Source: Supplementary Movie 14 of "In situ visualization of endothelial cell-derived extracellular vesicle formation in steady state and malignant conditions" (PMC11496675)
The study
The authors use two-photon intravital microscopy of the skull (calvarium) bone marrow in living, anaesthetised mice to follow the endothelial cells lining blood vessels, in healthy mice and in mice with blood cancer. They ask whether and how these cells release large extracellular vesicles.

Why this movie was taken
It is an example from the leukaemia part of the study. A Flk1-GFP reporter mouse was injected intravenously with MLL-AF9 acute myeloid leukaemia cells and filmed 18 days later. Green is Flk1-GFP, marking endothelial cells; red is membrane tdTomato in the leukaemia cells; grey, where shown, is bone (second harmonic signal). There is one field of view. The first supplied frame shows green and red, with an arrow labelled "Cell of interest"; the last shows green only, with a printed clock reading 100.5 min. Scale bar 50 µm. The exact frame interval is not stated for this movie. Some frames are repeated.

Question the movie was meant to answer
How does the marked endothelial cell behave over time in leukaemia-burdened marrow, and do its shape, its GFP signal or its surroundings change?

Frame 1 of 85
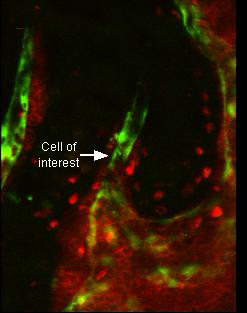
Endothelial cells here line the calvarial marrow vessels, thin-walled channels that carry blood, let blood cells pass in and out, and supply niche signals to haematopoietic cells. GFP reports activity of the gene for Flk1 (VEGFR2), the main VEGF receptor, so it marks these cells, and a change in it could mean altered expression, loss of cell contents or movement out of the optical plane. In other studies AML remodels this vasculature, with leaky vessels (PMC5598545), loss of vessels near bone, and endothelial cells that sometimes break into small fragments (PMC5766835); the film asks what one endothelial cell does amid such disease, including whether it sheds large vesicles.

At day 18 the leukaemia is well established: tdTomato signal packs the lower marrow and flanks the vessels, though individual cells are hard to separate there. More isolated tdTomato-positive bodies lie in the dark areas, which may be bone or unlabelled marrow since bone signal is not shown. The marked endothelial cell is still GFP-bright and elongated, in a narrow segment whose two walls run parallel; its thick, bright part is probably the cell body around the nucleus, tapering into thin extensions. Leukaemia cells sit close beside it, but contact cannot be judged from one plane. Against its outer side, next to one of them, lie small specks carrying both GFP and tdTomato signal, so endothelial material and leukaemia membrane may overlap there. A small round GFP-positive body also lies away from the vessels; its origin is unknown, and no release has been seen yet.

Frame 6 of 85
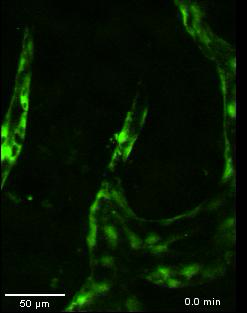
The endothelium has not changed, because this is the clock's zero point with the tdTomato signal removed. GFP alone now shows the starting state of the marked cell. Its body is still bright and continuous with its thin extensions, but a cluster of small GFP-positive specks, each a few micrometres across or less, already lies against its outer side, away from the lumen, together with a rounded bump on the cell itself.

The specks could be vesicles or fragments already shed, tips of protrusions joined to the cell out of plane, or debris taken up by a neighbouring phagocyte or leukaemia cell. Autofluorescence is also possible, but leakage from tdTomato is less likely, since the bright isolated leukaemia cells nearly vanish in this channel. The isolated GFP-positive body elsewhere also persists. In the lower marrow, GFP-positive endothelial cells still outline vessels within the leukaemic infiltrate, so endothelium remains there. No release has been seen yet.

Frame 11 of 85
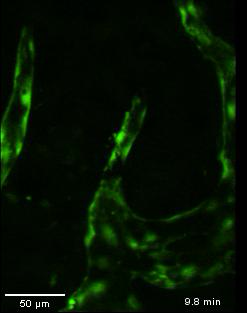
The marked endothelial cell is remodelling its lower process within minutes, while its body stays bright and in place. By 2.0 min a compact GFP-positive body has appeared at the tip of that process, and at 3.9 min it is about 4 µm across with a dark gap between it and the cell. It shrinks by 5.9 min, a row of small beads occupies the region at 7.9 min, and by 9.8 min the process again looks largely continuous and the round body is gone.

This could be cytoplasm pinching off as a large vesicle, or a swollen tip on a thin, dim tether that was later drawn back. Focus also seems to drift, since neighbouring vessels show different wall sections, so neither release nor retraction is proven. The specks beside the cell body persist nearby but look fewer by the end. That they linger fits material held outside the bloodstream or still attached, rather than carried off by flow.

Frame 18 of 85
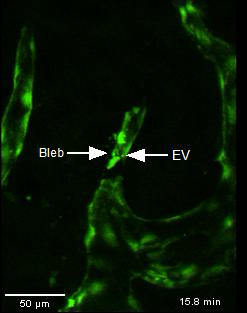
The marked endothelial cell is moving cytoplasm into its lower process and blebbing there. By 11.8 min a compact GFP-bright swelling fills the process, which the authors label a bleb. By 13.8 min it has become a longer, thicker lobe joined to the cell body only by a dim, narrow neck. At 15.8 min the lobe remains, the neck has broken into small rounded bulges (one labelled bleb), and the cell body looks rounder.

Blebs generally form when actomyosin contraction pushes cytoplasm out where membrane lifts off its cortex, so contraction at the neck is a plausible driver here. Early apoptosis could look similar.

A small GFP-positive body, about 2 µm across and labelled EV, now lies between the two walls. Its detachment was not captured, and it sits so near the opposite wall that its parent cell and any hidden tether remain uncertain. The upper end of the segment also looks shorter, perhaps from focus drift, while the outer specks persist.

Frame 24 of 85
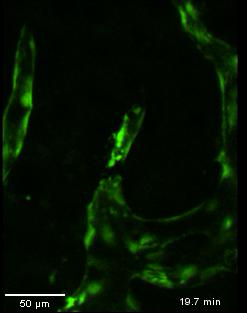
The marked endothelial cell keeps reshaping its lower process, which gathers into one lobe and then becomes branched and beaded within about 4 min. At 17.7 min the GFP-bright cytoplasm at its end forms a hooked lobe reaching across to the opposite wall, with a faint speck just beyond the tip. By 19.7 min that lobe has become smaller and lumpy, with dark hollows between rounded parts, and the speck is no longer separate. The labelled EV cannot be followed: it may have moved, merged with the lobe or left the plane.

Repeated cycles of cortical contraction and blebbing would probably produce this. The main rounded parts are still joined by GFP-positive bridges, which argues that the cell has constricted its process without breaking it up. The cell body has lengthened again and stays GFP-bright, so its earlier rounding was transient. That weakens, without excluding, early apoptosis and argues against gross membrane rupture. Nearby endothelium looks stable, so the activity is local.

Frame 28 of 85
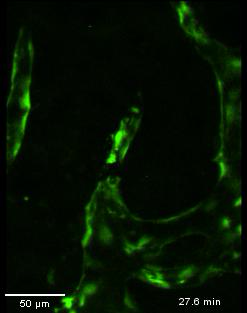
The marked endothelial cell now gathers its lower process into one compact lobe and holds it there, rather than breaking it up further. At 21.7 min the beads have largely merged into a branched, hooked process. By 23.6 min its tip has pulled back about 4 µm and the GFP-bright cytoplasm is condensed into a mass roughly 8–10 µm across, which persists through 27.6 min on a narrow neck below the cell body.

This quick regathering suggests that much of the earlier beaded material was still connected, weakening true fragmentation. Retraction and cortical contraction probably drive it. A neck behind a swollen lobe could come before scission of a large vesicle, but no separation is visible, and the lobe could also be reabsorbed.

The cell body stays GFP-bright, arguing against gross leakage. Specks beside it persist in varying numbers. The upper end looks patchier by 27.6 min, but focus drift may contribute, as neighbouring vessels also show different sections.

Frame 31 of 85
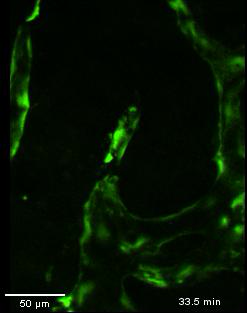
The marked endothelial cell keeps its lower process gathered in one lobe and compacts it, while the link to the cell body stays narrow and intact. The lobe shows a small pointed edge at 29.6 min, then a wedge about 6–7 µm across at 31.5 and 33.5 min, covering about a fifth less area than at 27.6 min. The link along the outer wall is dimmer than the lobe but no fainter than it was, so the cell holds a constriction without visibly tightening it. Sustained cortical contraction probably does this; it could come before scission of a large vesicle, but separation is not shown.

A small knob on the outer side of the cell body stands out more clearly by the end, close against the cell, which fits a bleb or one of the earlier specks still attached. The cell body stays GFP-bright; the dimming at 29.6 min affected neighbouring vessels too and reversed, so it was a field-wide imaging change rather than loss of contents. Neighbouring endothelium keeps its form, so the remodelling remains local. At 31.5 and 33.5 min only, a very bright elongated body at least 17 µm long appears beyond the end of a separate vessel, shifting about 18 µm between the two images. It may be a passing cell, endothelial fragment or bright debris, and nothing links it to the marked cell.

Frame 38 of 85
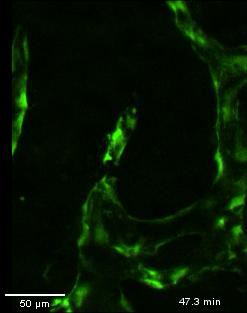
The marked endothelial cell has entered a quieter phase: its lower lobe stays attached and changes shape slowly, without the rapid beading and regathering of the first 20 min. Between 33.5 and 47.3 min the compact wedge flattens into a triangle still about 7 µm wide at its base, its tip draws back by 2–3 µm, and a thin GFP-positive strand now runs more clearly from it up to the cell body. The intact strand argues that the lobe was not about to pinch off. Cortical contraction has probably eased, perhaps with the base held to the wall or matrix, though slow retraction of the process would look similar.

The outer knob and nearby specks persist, and none is seen detaching. The cell body stays GFP-bright, which argues against lysis or advancing death. The upper end of the segment looks more broken up, but vessels in the lower marrow also show gradually different sections, so focus drift probably contributes.

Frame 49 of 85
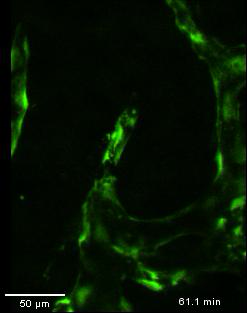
The marked endothelial cell keeps its lower lobe attached and reshapes it while its body begins to separate into two strands. At 49.2 min the authors label this lobe a bleb, with a short projection reaching toward the opposite wall. The projection is then lost, and by 61.1 min the lobe forms a narrow, upright wedge, about 5 µm wide instead of nearly 8 µm and tapering up toward the cell body. It stays bright, covers about the same area and does not retreat, so its cytoplasm has mainly been redistributed and not clearly drawn back or shed. Reassembly of the cortex under the bleb membrane could take in the projection in this way.

From about 59 min the single bright body resolves into an outer strand on the wall and an inner one about 3 µm away, on the side of the opposite wall. The outer strand is dimmer than the original body. The cell may be splitting or thinning lengthwise, or a second, overlapping endothelial cell may be coming into view, since neighbouring vessels also show slightly different sections. The cell stays GFP-bright, with no sign of lysis. The outer knob and specks remain beside it, which suggests stable attachment or trapping in the tissue.

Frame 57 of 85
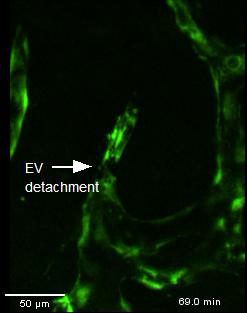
The marked endothelial cell now appears to shed a small piece from the tip of its lower process, while most of the process stays attached. The process first stretches toward the vessel junction at 63.0 min. By 65.0 min a compact GFP-bright body, roughly 2 µm across and labelled EV, sits at the end of a thin extension. At 67.0 min only a dim strand is resolved there, while the rest of the process has gathered back into a compact wedge about 4 µm wide. By 69.0 min a faint speck lies about 5 µm beyond the tip, labelled EV detachment.

Cytoplasm was probably drawn into a thin tether that then thinned and broke, as in pinching off. The speck is much dimmer than the body at 65.0 min, however, and the signal between it and the process falls without reaching background, so a remaining tether is possible, as is drift out of plane: a ring-shaped profile in a neighbouring vessel sharpens over the same minutes.

The cell body is now clearly two GFP-bright strands about 4 µm apart, the inner one brighter, and neither shows abrupt loss, which favours local release over lysis.

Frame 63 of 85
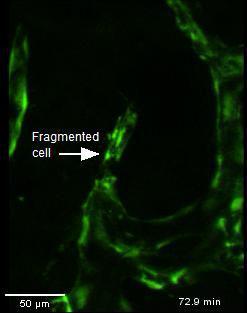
The marked endothelial cell is losing its continuous form and now appears as separate GFP-bright pieces, which the authors label a fragmented cell. By 72.9 min its lower process remains a compact wedge about 4 µm wide and 7 µm long, and the faintest part of its link to the main body has dimmed by about a quarter since 69.0 min. The outer of the two strands in the body has also lost about a fifth of its GFP signal, while the junction below dimmed by about a tenth and the inner strand kept most of its brightness. Repeated blebbing and thinning of the cytoplasmic bridge could produce this, as could a late stage of apoptotic fragmentation. The wedge and both strands still hold GFP, so gross rupture is unlikely, though slow leakage or spreading of the outer part cannot be excluded.

Complete separation is not proven. The upper end of the segment has become smoother and less speckled, and the ring-shaped profile in the neighbouring vessel has blurred into a wall-like section, so the focal plane shifted and thin bridges may be hidden.

The small body labelled as detaching at 69.0 min cannot be identified by 70.9 min. It may have been carried away, taken up or lost from the plane, so its fate is unknown. The knob on the cell's outer side remains, and surrounding endothelium shows no comparable break-up.

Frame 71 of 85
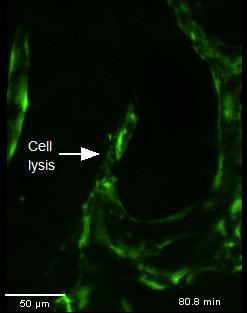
The marked endothelial cell abruptly loses most of the GFP-bright material along the outer wall, which the authors label cell lysis. Its fragments change little until 74.9 min and look slightly more beaded at 78.8 min. Within the next 2 min the lower wedge and the outer strand of the body lose about three-quarters of their signal and give way to faint, scattered specks. Membrane rupture best explains this speed, because soluble GFP would escape through a torn membrane, while sealed fragments could keep some and persist as specks; in dying macrophages, sudden membrane rupture likewise frees intracellular proteins (PMC6294780). Neighbouring vessels keep both their signal and their section over the same step, so general dimming or a focus shift is unlikely to be the main cause, though retraction out of plane could exaggerate the loss.

The inner strand of the body does not empty. It keeps its position and brightness as a GFP-bright spindle about 5 µm from the opposite wall. It is either part of this cell that had become sealed off, or a second endothelial cell that had overlapped it. The outer knob also remains and now stands alone.

The preceding blebbing and fragmentation suggest apoptosis ending in secondary necrosis, but no death marker confirms this. If the cell has died, the vessel lining may be locally breached; leakage is not measured here.

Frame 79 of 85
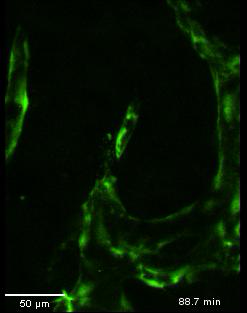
The marked endothelial cell does not recover: over the 8 min after the abrupt loss, its place along the outer wall holds only faint GFP-positive specks, which look finer and more scattered by 88.7 min. This persistence, while nearby endothelium stays in similar focus, favours real loss of the cell's contents over a brief focus shift, although withdrawal out of plane is still possible. The specks are probably membrane-sealed remnants that kept some GFP, and their lingering suggests that they are trapped in the tissue or stuck to the wall.

The inner spindle stays bright, with a fainter line of endothelium on the opposite wall about 6 µm beyond it. A shared cytoplasm should have drained together, so the spindle is probably a separate neighbour or a part sealed off before rupture. The outer knob also survives, which weakens the idea that it was a bleb still open to the cell and fits a sealed vesicle or material held by a phagocyte. No neighbour visibly spreads into the gap of roughly 15 µm above the vessel junction, so repair has not visibly begun.

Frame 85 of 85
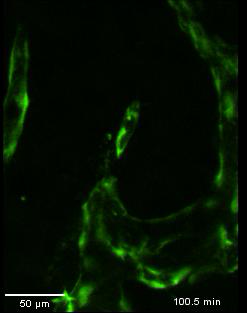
The marked endothelial cell stays lost, and about 20 min after its abrupt collapse the vessel wall has not visibly been rebuilt. Its place still holds only faint GFP-positive specks, sparser by 100.5 min. Slow breakdown, uptake by unlabelled phagocytes or dispersal could thin them, but some neighbouring vessels are also dimmer at the end, so focus may contribute. The absence of recovery over this time makes brief retraction or focus drift a less likely explanation for the original loss.

The inner spindle survives but changes: it thins to a curved outline, with a dark space between it and the opposite wall, and is about a tenth dimmer than at 88.7 min. This slow fall is unlike the rupture beside it, and could reflect flattening, slight leakage or movement out of plane. The outer knob remains, so both are probably sealed off from the ruptured cytoplasm. Endothelium below the gap sends no visible process into it, and 20 min is probably too short for neighbours to close it.

Overall, the movie supports blebbing, apparent shedding of a small vesicle, fragmentation and then probable lysis of one cell while nearby endothelium survives. In other work on AML marrow, endothelial cells occasionally broke into fragments, and GFP-positive endothelial debris of 1–4 µm with intact membranes was abundant in the vessels (PMC5766835), which fits this sequence. The movie does not show that leukaemia cells caused it, since they are not displayed during these events, nor does it identify the death pathway.

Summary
Endothelial cells line the marrow vessels as a thin living barrier, and their cortex normally holds cytoplasm in a flattened shape. In this leukaemia-burdened marrow, one cell lost that control while its neighbours largely kept their form. During the first 20 min its lower process swelled, beaded and regathered, with a 4 µm body briefly isolated at 3.9 min and a labelled bleb and small labelled EV at 15.8 min. From about 21.7 to 33.5 min the cytoplasm condensed into a lobe on a narrow neck. The lobe then stayed attached and bright, changing mainly in shape through 61.1 min. From about 59 min the cell body resolved into an outer and an inner strand. Between 65.0 and 69.0 min a body about 2 µm across apparently detached from the tip. The cell looked fragmented by 72.9 min, with the outer strand already fading, and between 78.8 and 80.8 min the outer strand and lower wedge lost about three-quarters of their GFP. Cortical contraction probably drove the blebbing, and membrane rupture best explains the sudden loss. The inner strand survived as a spindle. At 100.5 min only faint specks marked the lost part, and repair was not visible.

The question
The movie answers partly. The marked cell's shape clearly changes: it blebs (frame 18), keeps an attached lobe (frames 38–49), apparently sheds a small vesicle (around frame 57) and fragments (frame 63). Its GFP then falls abruptly (frames 70–71) and does not return by frame 85, supporting lysis. Nearby vessels keep their signal and section across that step, so the loss is local. Vesicle release is less certain, because a dim tether or drift out of plane could be missed. Leukaemia cells lie close by in frame 1 but are not displayed afterwards, so changes in them, and their role, cannot be judged. Another movie of the same study, not described as leukaemic, shows two endothelial cells breaking into GFP-bright beads over about 3 h, so fragmentation alone need not mean leukaemia. The death pathway and vessel leakage are untested here, although the study reports Annexin V-positive endothelial cells and fragments in AML marrow at the same stage.

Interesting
First, GFP-positive specks lay outside the cell from the start, partly overlapping tdTomato signal, and one outer knob outlasted the collapse. They may be earlier sealed vesicles, or debris held by a perivascular phagocyte or leukaemia cell. I am moderately confident that the knob was separate from the ruptured cytoplasm, but unsure what it is. Labelled macrophages, a membrane dye, continuous tdTomato imaging and three-dimensional stacks would test this.

Second, the collapse spared the inner strand, which had been visible next to the dying one for about 20 min and faded only slowly afterwards. Either the marked cell sealed off part of itself before rupture, or two overlapping cells had looked like one. I slightly favour two cells, because a shared cytoplasm should have drained together. Mosaic multicolour endothelial labelling, a nuclear marker and z-stacks would decide; two nuclei would support two cells.

Third, the marked cell blebbed and partly recovered for over an hour before its sudden loss. It may have been under sublethal stress, with repeated membrane repair, before committing to death. The affected segment also had a gap of about 12 µm above the junction at the start and about 15 µm after the collapse, so it may be a regressing vessel, though one curving out of plane is equally plausible. Both ideas are tentative. Live caspase and calcium reporters, annexin V and a membrane-impermeant dye would order the events, caspase or ROCK inhibition would test mechanism, and intravenous dextran with imaging over days would show flow, leakage and pruning.

